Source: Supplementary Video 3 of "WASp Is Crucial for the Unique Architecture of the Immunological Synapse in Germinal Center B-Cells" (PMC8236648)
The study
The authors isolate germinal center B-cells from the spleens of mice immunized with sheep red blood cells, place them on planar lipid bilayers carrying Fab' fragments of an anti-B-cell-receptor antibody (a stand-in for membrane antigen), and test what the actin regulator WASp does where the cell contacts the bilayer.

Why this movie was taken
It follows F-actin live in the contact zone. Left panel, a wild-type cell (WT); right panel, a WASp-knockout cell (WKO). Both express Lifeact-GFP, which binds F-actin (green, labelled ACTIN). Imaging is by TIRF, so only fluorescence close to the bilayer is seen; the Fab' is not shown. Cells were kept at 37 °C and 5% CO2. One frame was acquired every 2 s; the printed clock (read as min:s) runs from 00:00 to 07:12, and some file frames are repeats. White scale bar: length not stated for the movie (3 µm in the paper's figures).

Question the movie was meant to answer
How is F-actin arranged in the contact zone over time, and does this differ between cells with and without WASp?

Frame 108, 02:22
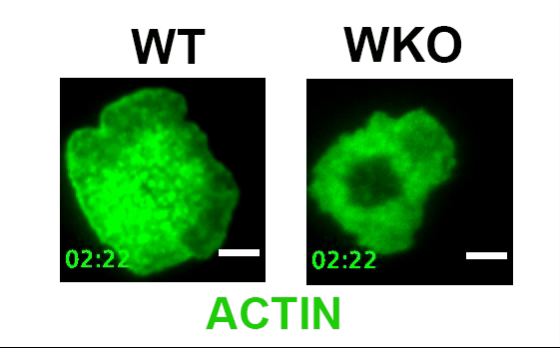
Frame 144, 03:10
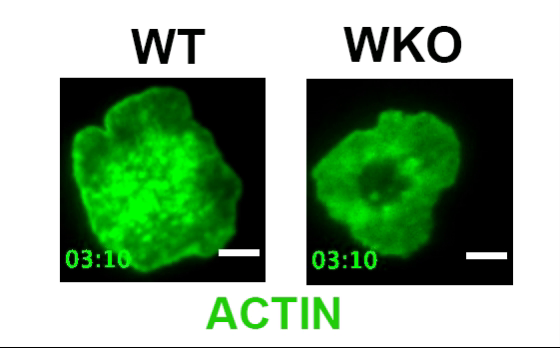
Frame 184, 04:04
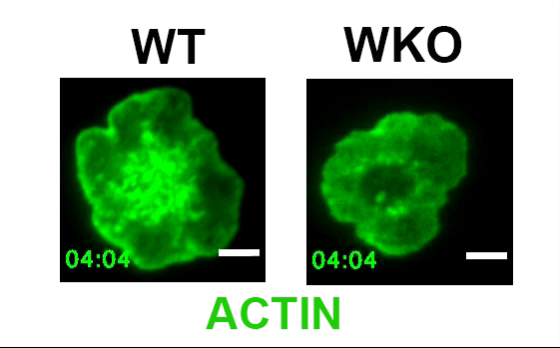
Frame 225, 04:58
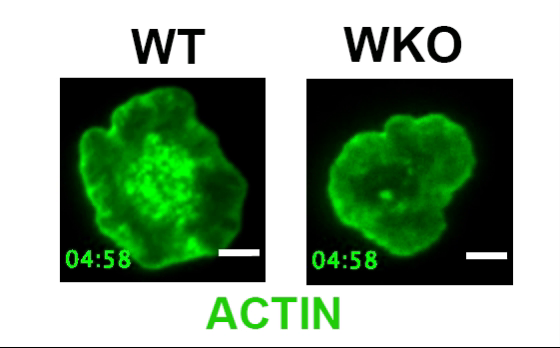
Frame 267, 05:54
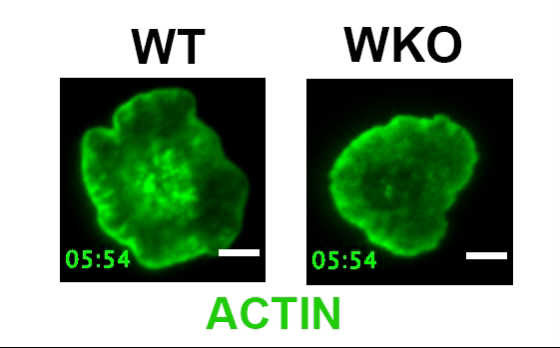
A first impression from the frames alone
The central actin network narrows and slows its turnover while the contact outline stays fixed. Frames: from about 02:22 the wild-type outline barely moves, yet the foci-rich domain shrinks steadily. My notes give about 6.7 µm at 03:10 and 3.9 µm at 07:12, if the bar is 3 µm. The half-change time of its foci pattern lengthens from about 10 s to over 30 s. The rim keeps its brightness while the lamella dims. Established: contraction after spreading in naive B-cells usually involves shrinkage of the contact. Inference: edge and core are uncoupled here. The core may be maturing from an Arp2/3-dependent, fast-renewing meshwork into a more bundled or crosslinked one, perhaps as receptor signalling decays or myosin II is recruited. A steady loss of nucleation at the core border would narrow it equally well.

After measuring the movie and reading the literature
Wild-type actin core tightens inside a fixed footprint
In the one normal germinal-center B cell filmed, the bright central patch of actin shrinks while the cell's footprint stays the same size, much as the authors already describe, and its apparent slowing is mostly long-lived spots being added to a flicker that carries on unchanged.

First, the limits: one wild-type cell, no independent repeat (0 of 2 movies), and no test of cause, because no myosin, Arp2/3 or crosslinker was imaged and nothing was inhibited.

After landing, this germinal center B cell fills its contact with a granular actin network. By about two and a half minutes the footprint stops growing and stays put: area changes 3% from 192 to 432 s. Inside it the bright network draws in, from about 7.6 to 4.6 µm across if the bar is 3 µm.

Much of the early core is saturated. Brightening and clipping the last frames gives a radius of only 34 px, against 50 px measured at 190 s, and narrowing continues (37 to 32 px) once clipping is nearly gone. The rim keeps its brightness while the ring outside the core loses about 40%. Global bleaching does not explain it. Two width measures disagreed: one inflates under gain, and contours tied to the dimming lamella show no narrowing.

Actin moves inward at 7-11 nm/s outside the core and more slowly within. At 304-424 s flow at the core margin is inward in 8 of 8 sectors and the margin closes in 7 of 8, at matching average speeds near 5 nm/s; in the clipped early window it closes in only 5 of 8. So transport plausibly sets the margin's motion. But lamella flow is steady throughout, so narrowing also needs a falling supply or net loss, and the WASp-null cell flows inward without a bright core.

Turnover needs rewording. The pattern's half-time lengthens from about 12 s to 30-50 s or more, yet change over 2-10 s is constant from 194 s; spot contrast and slow variation grow. Long-lived foci are added to continuing flicker. The annulus lengthens as well. Bundling or crosslinking is not shown. Signalling decay is disfavoured by the paper's persistent phosphorylation.

The paper already says that foci 'gradually became centralized' and persist and that area is maintained, unlike in naive cells; Fig 5H shows it and Fig 4C appears to be this cell. It does not plot core width, flow or turnover against time. Its average Lifeact signal rises (Fig 4D), so this cell's dimming is atypical. In naive B cells centripetal foci accompany contraction (PMC10715734); that contrast is what remains, and the authors largely imply it.

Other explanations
1) Net loss of actin or foci at the core border as the main cause: about 0.3. For: ring dims most (ratio 0.57-0.59; mean 181 to 85 from 240 to 426 s); foci per WT cell fall on average from 3 to 7 min (Fig 5F); steady flow cannot narrow a core by itself. Against: late margin speed matches local flow in 7 of 8 sectors on average. Not tested: nucleation rate.
2) Bleaching, clipping or thresholding for the whole effect: about 0.05. For: early core 13-24% clipped; area half-maximum inflates under gain (61 to 82 px at x1.8, 107 px at x2.5); contours tied to the dimmest lamella show no narrowing. Against: radial gain-plus-clip null fails and narrowing continues after clipping, rim ratio 1.03.
3) Core membrane lifting out of TIRF: about 0.05. For: in Video 1 uneven IRM contrast appears around the shrinking core after about 290 s. Against: lateral inward flow. IRM sign is ambiguous.
4) Maturation of a fast branched mesh into a bundled or crosslinked one: about 0.1 as a contributor, untested. For: persistent contrast rises. Against: change over 2-10 s does not fall after 194 s.
5) Signalling decay as driver: low. Against: WT pCD79a MFI in Fig 1B is kept to 20 min and the text says pCD79a and pSyk persist. Not measured in this cell.

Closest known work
Nearest: PMC8236648 (source, opened). Same cells; centralizing foci and kept area stated and shown. Left over: time course of width, flow speeds, and turnover split into constant fast and growing slow parts.
PMC10715734 (opened, passages): naive splenic B cells; foci born behind lamellipodia move centripetally via N-WASP/Arp2/3 with myosin II. Same: inward foci after maximal spreading. Differs: there such foci accompany contraction and were not detected in non-contracting cells; here they move in a non-retracting footprint.
PMC6917489 (opened, passages): B-cell Arp2/3 foci with lifetimes; Src-family or Syk inhibition lengthens lifetime. Differs: no narrowing or lifetime change with time in the passages read.
PMC9142150 (opened, passages): actomyosin arcs with ICAM-1, also in GC B cells. Differs: integrin ligand present, arcs rather than foci.
PMC4355629 (opened, passages): WASP-dependent foci in T cells. Differs: cell type.
PMC2535565 (abstract only): fast peripheral to slow inner retrograde flow, the general kind of flow step seen here.

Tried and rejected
Absolute threshold (170) width: 105 to 15 px, driven by dimming. Multiples of lamella level: no narrowing (1.8x contour 87 px at 194 s, 81-101 px at 392-414 s), because the reference dims and peripheral patches merge. Spot counts and densities: sparse and suppressed by early clipping. Texture-defined core: no consistent trend. Early sector margins: unreliable under clipping, 3 of 8 move out. Actin-BCR correlation: -0.04 to -0.28, no support for BCR-driven placement. WKO as turnover control: half-times 35, 43, 36, 20 s, not monotonic (also 37); it has no comparable core, so it only argues against an optics-wide cause. The claim of a slower overall rate was dropped after a check.

